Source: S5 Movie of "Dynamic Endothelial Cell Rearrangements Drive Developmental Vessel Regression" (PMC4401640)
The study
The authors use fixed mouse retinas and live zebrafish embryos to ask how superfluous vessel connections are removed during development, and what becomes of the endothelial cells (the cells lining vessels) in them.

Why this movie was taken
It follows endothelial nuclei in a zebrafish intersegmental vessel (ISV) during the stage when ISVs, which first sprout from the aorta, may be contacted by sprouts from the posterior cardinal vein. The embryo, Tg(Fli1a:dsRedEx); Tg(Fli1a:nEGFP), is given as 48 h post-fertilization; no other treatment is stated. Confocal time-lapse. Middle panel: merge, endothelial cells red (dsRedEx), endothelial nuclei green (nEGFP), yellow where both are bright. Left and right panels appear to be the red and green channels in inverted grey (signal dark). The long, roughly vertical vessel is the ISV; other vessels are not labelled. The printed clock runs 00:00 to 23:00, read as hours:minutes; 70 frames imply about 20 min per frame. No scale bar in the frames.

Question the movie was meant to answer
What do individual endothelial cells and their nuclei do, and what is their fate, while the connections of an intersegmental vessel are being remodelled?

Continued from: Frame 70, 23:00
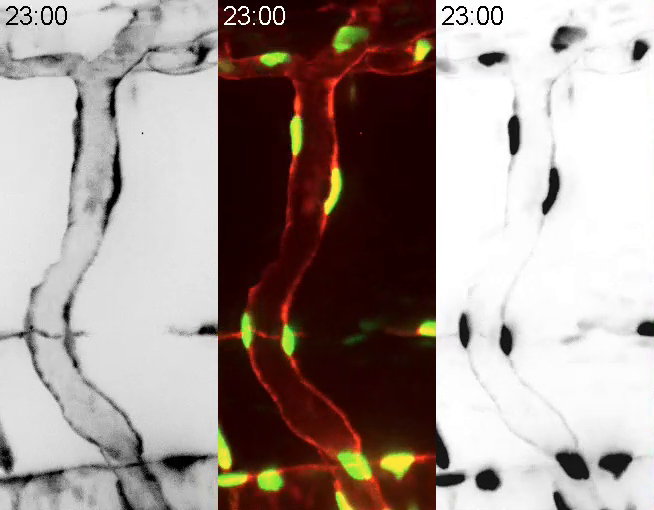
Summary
An intersegmental vessel (ISV) is a short endothelial tube whose cells can migrate, divide and exchange positions without visibly breaking it. This ISV began with a thin, nucleus-free aortic connection and two mid-vessel nuclei. From 03:00 a strand of cytoplasm, probably from a venous sprout, joined it above that foot, giving two roots (clear at 04:20). The new root gained cells and paired walls, and by 10:20 a continuous lumen was plausible. The aortic foot thinned to a thread that stayed traceable until 12:20 and was broken by 12:40; its nucleus-free remnant was gone by 15:40. An upper ISV cell divided at 04:20–04:40, a presumed venous cell at 12:00–12:40, and an upper and a basal cell at 17:00–18:00. Daughters usually parted along the tube, and from 13:40 many cells shifted dorsally, with some entering the DLAV. By 23:00 the ISV was wide and open, with nuclei along both walls. Flow was never visible, so its guiding role is inferred.

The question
The movie answers this partly. Endothelial cells migrate in both directions, pass one another, divide and sometimes leave for the DLAV, while presumed venous cells populate the ISV (06:20–15:20). At 04:20 nEGFP escaping from the dividing upper ISV cell spread into the aortic foot, so the foot was at least partly the cytoplasm of a cell whose nucleus lay far up the vessel. Its daughters then settled near the bend and at the DLAV. A nucleus in the aortic roof beside the foot also left, sliding toward the vein by 09:00. The link is lost between 12:20 and 12:40 without a visible dying cell, leaving only a speck without nEGFP. Pruning here fits retraction and rearrangement rather than death.

The limits matter. The foot never clearly held a nucleus, so no whole cell can be followed out of it. The final thread took up no nEGFP from the venous cell dividing at 12:00, so it was probably not that cell's, but which cell gave it up is unknown. No death marker was used, and this is one vessel. The DLAV nucleus that vanished at 22:00 was probably lost to a change in imaged depth.

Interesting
1. Cells of the venous root move mainly dorsally after pruning, and some upper cells exit into the DLAV (13:40–23:00). A venous ISV should carry blood ventrally, so they may be migrating against flow; elsewhere venous cells moving upstream displace the original ISV cells into the DLAV (PMC6294260). The movement is clear; the cause is a guess. Test: image blood cells, photoconvert root cells, and slow or stop the heart.

2. The lumen nearly closed during the 04:20 mitosis and reopened by 04:40, but stayed open at 17:00 in a wider tube. Elsewhere, ISV tubes made of single cells collapse at mitosis while multicellular ones stay open (PMC4610218), so this ISV may have changed architecture as cells were added. Moderately sure, from very few divisions. Test: junction reporter plus lumen dye at faster intervals.

3. A presumed parachordal lymphatic precursor repeatedly extends to and across the ISV bend, then pulls back (11:00–23:00), and the wall cornered at first contact. It may probe or pull on the vessel. Its identity is probable, physical attachment uncertain. Test: prox1a or lyve1b reporter, z-resolved imaging, and laser cutting of the process.

